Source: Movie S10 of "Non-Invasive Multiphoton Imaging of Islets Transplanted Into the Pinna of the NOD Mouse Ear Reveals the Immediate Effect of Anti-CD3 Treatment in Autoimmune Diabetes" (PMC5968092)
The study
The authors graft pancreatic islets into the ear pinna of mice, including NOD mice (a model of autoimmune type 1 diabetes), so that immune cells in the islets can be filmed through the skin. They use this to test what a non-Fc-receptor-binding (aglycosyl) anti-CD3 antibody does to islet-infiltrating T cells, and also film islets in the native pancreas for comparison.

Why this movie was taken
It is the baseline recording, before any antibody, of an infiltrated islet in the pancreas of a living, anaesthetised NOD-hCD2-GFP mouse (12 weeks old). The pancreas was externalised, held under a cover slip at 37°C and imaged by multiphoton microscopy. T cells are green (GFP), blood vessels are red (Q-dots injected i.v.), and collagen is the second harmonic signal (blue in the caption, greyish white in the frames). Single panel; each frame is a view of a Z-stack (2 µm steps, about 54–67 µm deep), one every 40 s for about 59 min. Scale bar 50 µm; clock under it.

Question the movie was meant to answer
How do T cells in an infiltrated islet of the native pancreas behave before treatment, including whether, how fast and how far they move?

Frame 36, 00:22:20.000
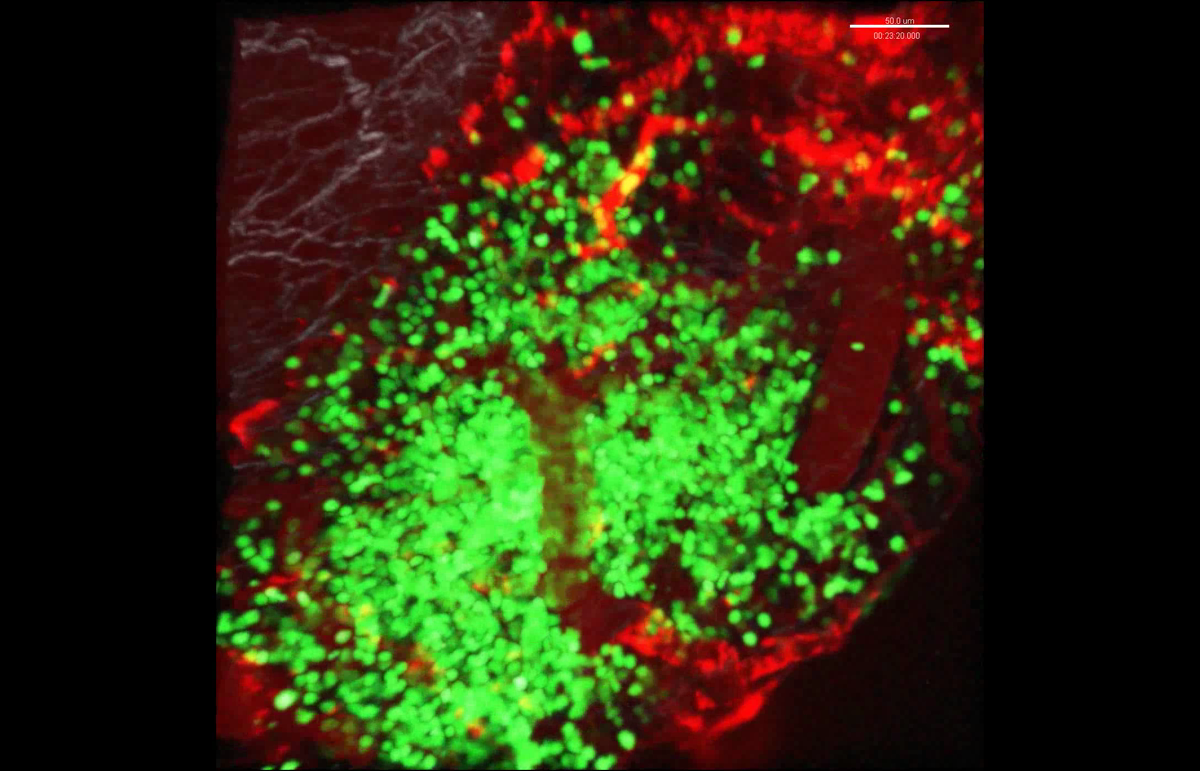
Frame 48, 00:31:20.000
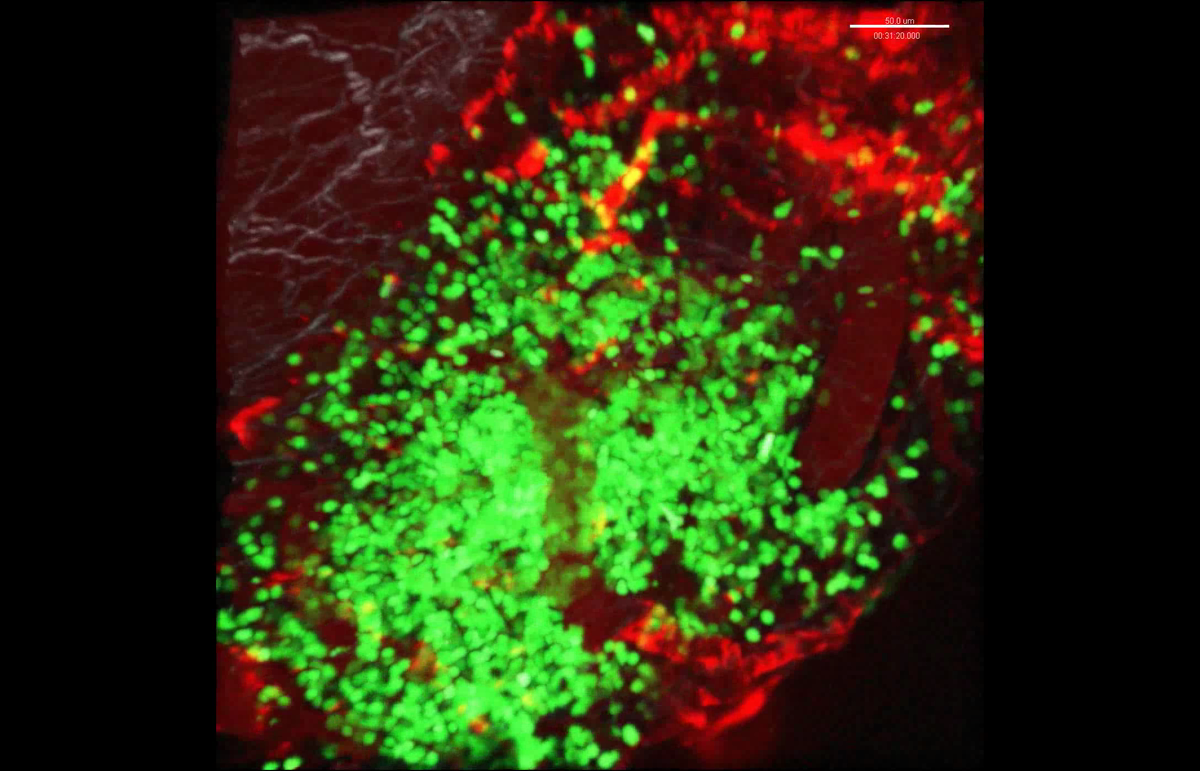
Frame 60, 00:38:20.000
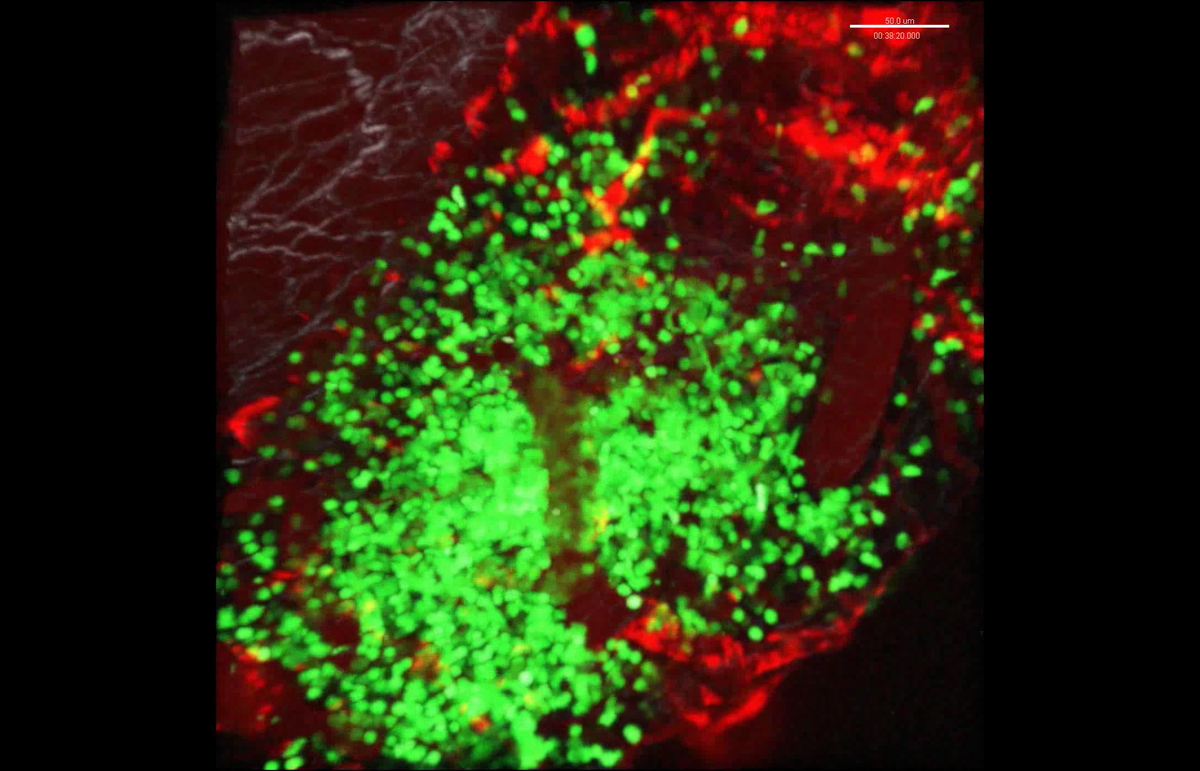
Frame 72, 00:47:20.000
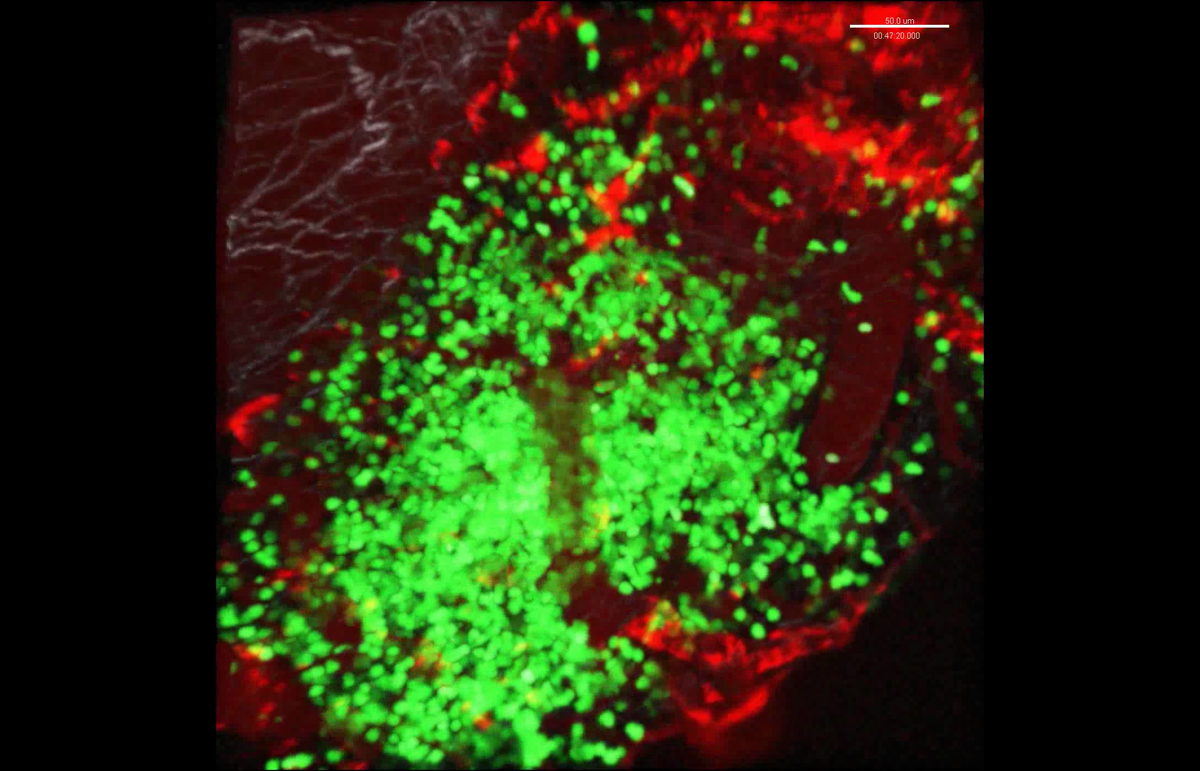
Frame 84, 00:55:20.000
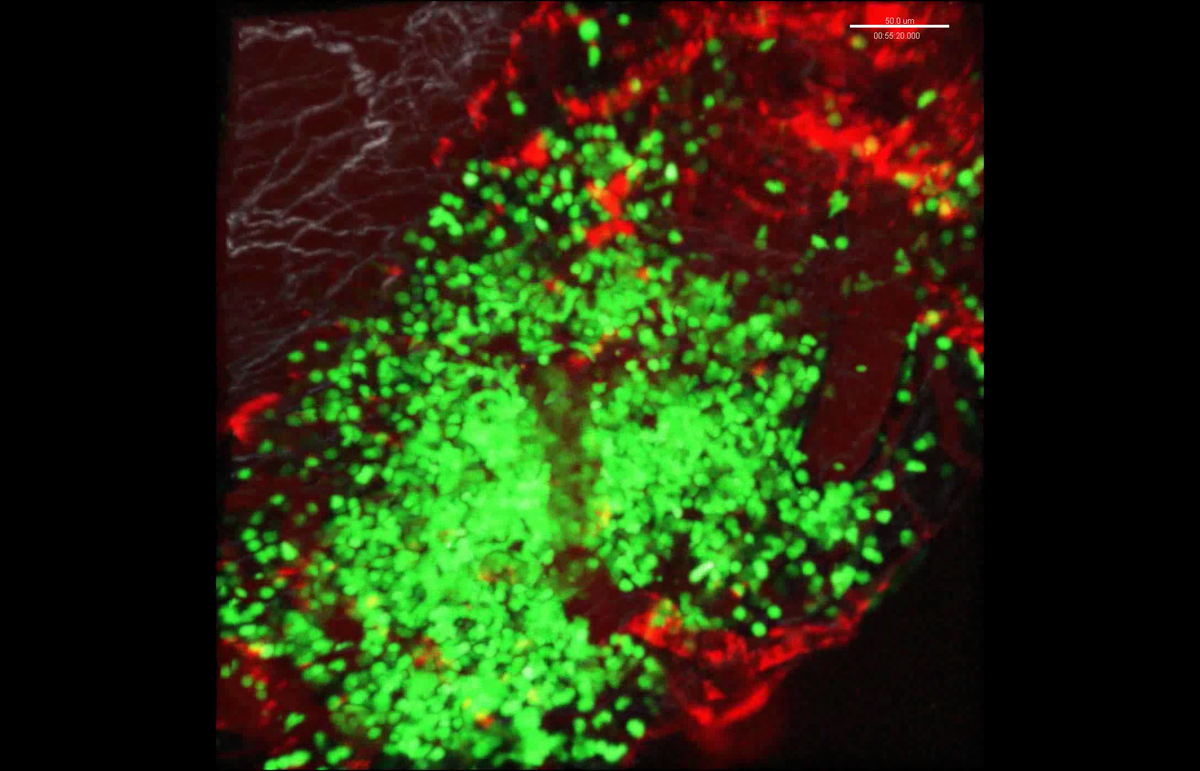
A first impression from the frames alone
Unusually bright cells arrive one after another, stop around the same narrow vessel and do not leave. Frames: one very bright cell stops just beside the vessel at about frame 33 and is still there at frame 90, turning from round to elongated. A second appears fixed at the outer side of the cap from about frame 62. A third arrives on the opposite side of the vessel at about frames 72-74, moves once and then holds. All three are present at the end, so the count of stopped bright cells only rises. Established: leukocytes can arrest in islet vessels before entering tissue. Inference: this vessel territory may have begun to capture circulating leukocytes during imaging, either by endothelial activation or by slowed flow. This differs from the bright cell near the central vessel, which lodged and then left.

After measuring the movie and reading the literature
Bright immune cells stop and stay put
In one inflamed mouse islet, three unusually bright T cells stopped one after another and stayed to the end of the film, but 0 of the 3 sat closer to the suspected blood vessel than the typical neighbouring cell, so the film does not show that this vessel was capturing them.

The tests that would settle the capture hypothesis cannot be run on this file: depth, endothelial activation, adhesion molecules and flow are not recorded. The one test that can be run, distance to the vessel, came out against it.

The observation itself is largely real. Three very bright T cells in the upper cap hold from frames 33, 61 and 73 to the end (3 of 3), shifting 1-5 um relative to tissue. Movie S11 shows the same islet after anti-CD3. When the movies are aligned, bright cells sit within about 6 pixels of all three predicted places, and are still near them late in S11. Identity across the gap is inferred, and cell 1 becomes no brighter than some neighbours, so its late identity is uncertain.

The link to the vessel is not supported. At f90 the cells lie 20, 59 and 20 um from its edge in projection; the 47 cells of the cap have a median of 19 um, so 0 of 3 were closer than typical. Three cells cannot exclude a weak effect. Bright cells also do not only accumulate: several sightings came and went, though some may be cells 2 and 3 before they settled. And staying is common: 51% of cap positions at f33 were still occupied at f90, against 7% by chance.

How they arrived is only partly seen. Cell 2 is followed through tissue from f51 to f61. Cell 3 appears to come from outside and move towards the vessel. For cell 1, bright objects at f29-31 lay 11-15 um from the vessel, slightly nearer than its resting place, which counts against my reading and keeps a recent exit possible. No exit from the lumen was seen in any of the three.

One change does favour the first reader: the vessel's upper arm loses its Q-dot signal while the lower limb does not. Red falls across the field too, and depth drift is possible, so altered flow remains untested.

The best reading is ordinary stop-and-go migration of cells already in the tissue (about 70%); recent extravasation is the main alternative (about 13%). Figure 4 of the source plots tracks of this very region, mostly confined, and its text attributes slow movement to target engagement. Run-and-pause migration, islet confinement, intravascular arrest and contacts lasting over an hour are published. What is left is the history of three cells in one islet. The cause of their stopping, their brightness and any resistance to anti-CD3 are untested.

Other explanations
1. Recent extravasation, then stopping outside the vessel, about 13%. For: known in infiltrated NOD islets; f29-31 bright objects 11-15 um from this vessel; other red structures are nearer to cells 2 and 3 (17.4 and 8.6 um at f90). Against: exit seen in 0 of 3; cell 2 came through tissue; cell 3 moved towards the vessel.
2. Depth or focus change reveals cells already there, about 9%. For: projection, tissue drift of (-27,+23) px, a right-hand cell absent at f67-69 and back at f70. Against: steps before stopping, and neighbours do not change together. Not testable without z-stacks.
3. This vessel begins capturing circulating leukocytes by activation or slowed flow, about 5%. For: the upper arm loses Q-dot signal (red 213->52 at the bend) while the lower limb keeps about 190-200. Against: 0 of 3 cells nearer than the cap median, no bright newcomer detected in the lumen, and red falls field-wide (53->39). Flow, endothelial activation and adhesion are untested.
Remainder: mixed causes or wrong linking. Percentages are my judgement.

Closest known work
Nearest: PMC5968092 (source, passages and Figure 4 opened): same region, low pre-antibody motility; no individual bright cells described.
PMC5990596 (opened, passages): T cells confined in islets, and runs interleaved with pauses along vessels and matrix in exocrine tissue; transferred transgenic cells, 10-27 min movies. Nearest published behaviour outside the source.
PMC6365440 (opened, passages): T cells arrest inside islet vessels near CD11c+ cells and extravasate slowly; here the cells lie outside this vessel in projection and entry is not seen.
PMC5778106 (opened, passages): islet arrest coefficients above 80%, CD4 arrest MHC class II-dependent; mechanism untested here.
PMC3009738 (opened, passages): a minority of T cells keep contact with beta cells for over an hour; beta cells are not visible here.
Left as new: only the individual histories of three bright cells followed into the post-antibody movie.

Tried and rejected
Vessel clustering: no support (0 of 3 below the cap median). No departures: rejected, transient bright sightings exist. First drift correction was too small, so static objects still moved about (9,-15) px and its retention test sat at chance for f1 or f33 to f90; replaced by template matching. A check's frame-to-frame follower, on the same poor registration, kept 23 of 44 cells from f33 to f90. Automated bright tracks jump identity in dense areas and a check's list was truncated; used only as a guide. Q-dot loss used the first registration, so magnitudes are approximate. Vessel edge depends on a colour threshold and on projection, and the vessel mask shrank over time as the upper arm faded. No further test of bright versus ordinary retention with matched identities was run.

